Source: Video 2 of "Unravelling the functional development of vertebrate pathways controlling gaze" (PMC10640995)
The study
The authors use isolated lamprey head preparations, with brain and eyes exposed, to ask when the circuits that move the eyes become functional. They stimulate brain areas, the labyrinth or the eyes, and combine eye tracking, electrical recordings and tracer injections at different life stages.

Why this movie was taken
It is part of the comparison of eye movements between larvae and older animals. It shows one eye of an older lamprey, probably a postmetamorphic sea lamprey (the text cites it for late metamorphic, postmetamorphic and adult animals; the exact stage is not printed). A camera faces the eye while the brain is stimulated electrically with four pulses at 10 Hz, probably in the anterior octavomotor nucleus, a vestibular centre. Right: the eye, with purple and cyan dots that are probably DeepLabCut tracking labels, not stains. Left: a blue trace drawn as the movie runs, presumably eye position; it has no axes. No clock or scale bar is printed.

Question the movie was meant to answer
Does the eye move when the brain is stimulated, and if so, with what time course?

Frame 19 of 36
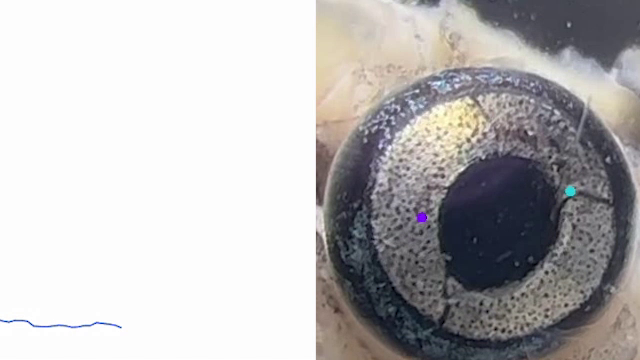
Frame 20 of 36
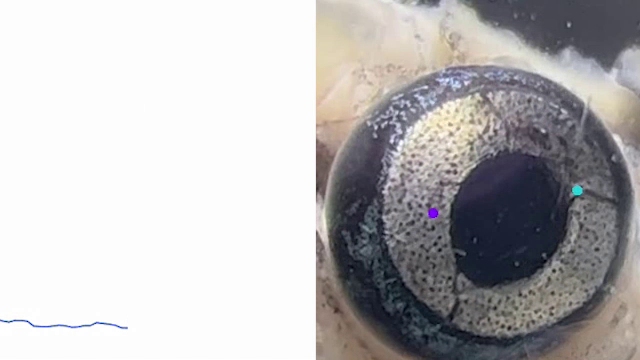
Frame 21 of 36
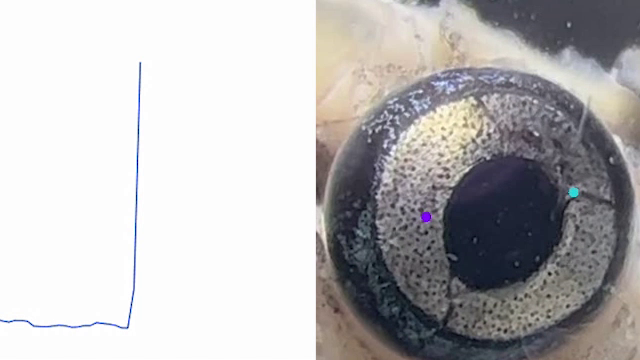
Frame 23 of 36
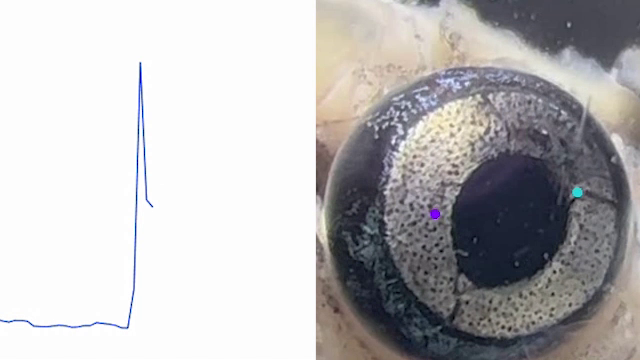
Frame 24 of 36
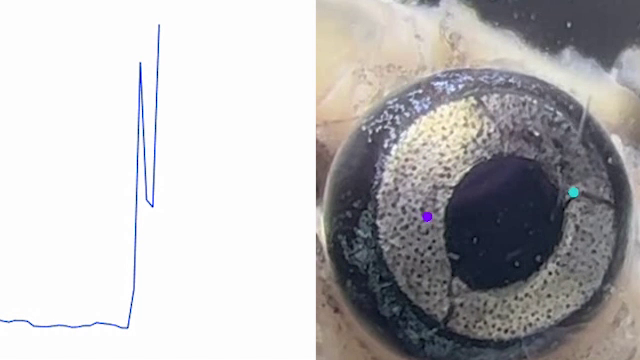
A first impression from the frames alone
The pauses between turns probably hide the start of the next contraction. Seen: the first turn begins with a small step one sample before its peak. In the three troughs, the sample at the same phase falls only a little, roughly 5, 15 and 6 units of drawn height, whereas the second sample after the fourth peak, with no turn to follow, falls by roughly 35. The shortfall of about 20 to 30 units is close to the first turn's early step of about 30. Inference: the eye is probably not pausing. Continued relaxation may be cancelled by the slow start of the next contraction, at much the same phase each time. That would mean a consistent delay after each pulse, and troughs that overstate the unrelaxed deviation. The units are rough readings from the contact sheets.

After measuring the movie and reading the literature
Eye's pauses probably hide the next contraction's start
In one lamprey whose brain was pulsed ten times a second, the eye seems to pause between jerks, but the pixels show it still sliding back sideways while already being lifted, probably by the start of the next muscle contraction.

Limits first. This is one animal, one train and one undisturbed decay. Shorter trains, a stimulus marker and the pixel frame just after the fourth peak are unavailable, so the cause of the effect cannot be settled here.

An older lamprey's eye makes four quick turns when its brain is pulsed at 10 Hz, and the drawn trace nearly flattens between them. The reader suggested that relaxation continues, masked by the slow start of the next contraction.

The observation holds. In 3 of 3 troughs the second sample falls less (7.5, 22 and 7.5 units) than at the same phase after the last turn (50). The first turn's opening step is 38. Fig 1E plots the same shape.

The trace mostly follows one label's sideways motion, so I registered the iris without the labels. Eye and plot lose different samples; the alignment is well determined (residual 3.8 against 18.9). In 2 of 2 troughs with both frames surviving, the eye does not pause. It slides back sideways while moving up, by 0.61 px in 52 of 52 non-overlapping patches and by 0.46 px in 50 of 52. In the first measurable step of the later decay only 5 of 52 move up, though weak lift (0.06-0.08 px) occurs in about 30 of 52 afterwards. Static frames, injected shifts and four stable surrounding patches behave as they should.

Upward is also how the first turn opens. Subtracting the phase-matched decay frame leaves +1.42/-0.84 px for trough 3 and +1.17/-1.26 for trough 2, like the opening step of +1.00/-0.85. Trough 1 does not match (-0.31/-1.56), nor in the trace (-7 units); smaller accumulated displacement early in the train may be why (inference). These differences also resemble the main upstroke, and the fitted weights have wide intervals.

Overlapping twitches explain this best, at about 72%. Rebound or antagonist relaxation is the main rival. The eye's low position after the last turn speaks against it, but the missing frame keeps it open. The fourth twitch is not a copy of the third: its first fall is smaller, and total two-sample falls are similar throughout (145, 151, 138, 151).

A consistent delay is untested. Thirty samples per second divides 10 Hz exactly, and Fig 1E's ticks disagree with its scale bar. Troughs probably overstate unrelaxed deviation, by up to about 38 units if the step is a fair measure.

The paper reports one turn per pulse, and its EMG shows one burst per pulse; it does not discuss troughs in the passages read. Decomposing unfused contractions is established, so this is a new case of a known kind. A possible two-stage turn, first upward and then sideways, is the only less ordinary detail.

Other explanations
Elastic rebound, or antagonist relaxation at a different rate (15%; the paper notes co-activated antagonists): would also lift the eye in the troughs. Against: frame 29 sits low (dy +0.37 against -1.15, -0.90, -0.58 at the same phase). The decisive preceding frame is missing.
Smaller or phase-shifted fourth twitch as the whole explanation of the shortfall (8%): scaling trough 3 by 279/304 predicts 152, not 128, and earlier sampling should raise that sample; neither explains the lift. It does contribute, see (c).
Tracking, drift or compression artefact (5%): the trace is imperfect for small changes, but label-free registration, three patch sizes, injected shifts and the surroundings agree.
Step as a clipped piece of the fast upstroke, or a blended frame: this would alter only the 'slow start' wording. Warping frame 18 fits frame 19 better than mixing neighbours (residual 6.4 vs 21.6, upper-left iris); no row gradient (0.097-0.104) and a steeper direction, 40 vs 20 deg. Exposure time is unknown, so slowness is not proven.
True standstill (<3%): the pixels keep moving sideways in both measurable troughs.

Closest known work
Nearest opened: PMC5021327 (excerpts), rat hindlimb motor units: unfused tetanus decomposed by subtracting earlier twitches, with a lead time before each contraction. Same principle; differs in muscle, in measuring force rather than eye position, and in having known pulse times. Left as new: only that this probably happens in a lamprey's evoked eye turns, with the onset visible as lift.
PMC9365791 (excerpts): adult lamprey AON stimulation with EMG and eye video; eye movement grows with EMG; no trough analysis in the passages read.
PMC9906860 and PMC3809356 (search abstracts only): summation of twitches. PMC5096416 (abstract only): rabbit extraocular twitch relaxation.
6 searches found nothing on troughs between lamprey eye turns.

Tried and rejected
First alignment seemed to show no shortfall in the pixels; rejected when the fixed drop pattern cut the residual. Frame blending and rolling shutter not supported. Latency from Fig 1E ticks abandoned. Overlapping patches exaggerate independence, so repeated with non-overlapping ones. Larval Movie 1 as control: no discrete turns. Superposition arithmetic kept only as a restatement of the phase-matched difference.

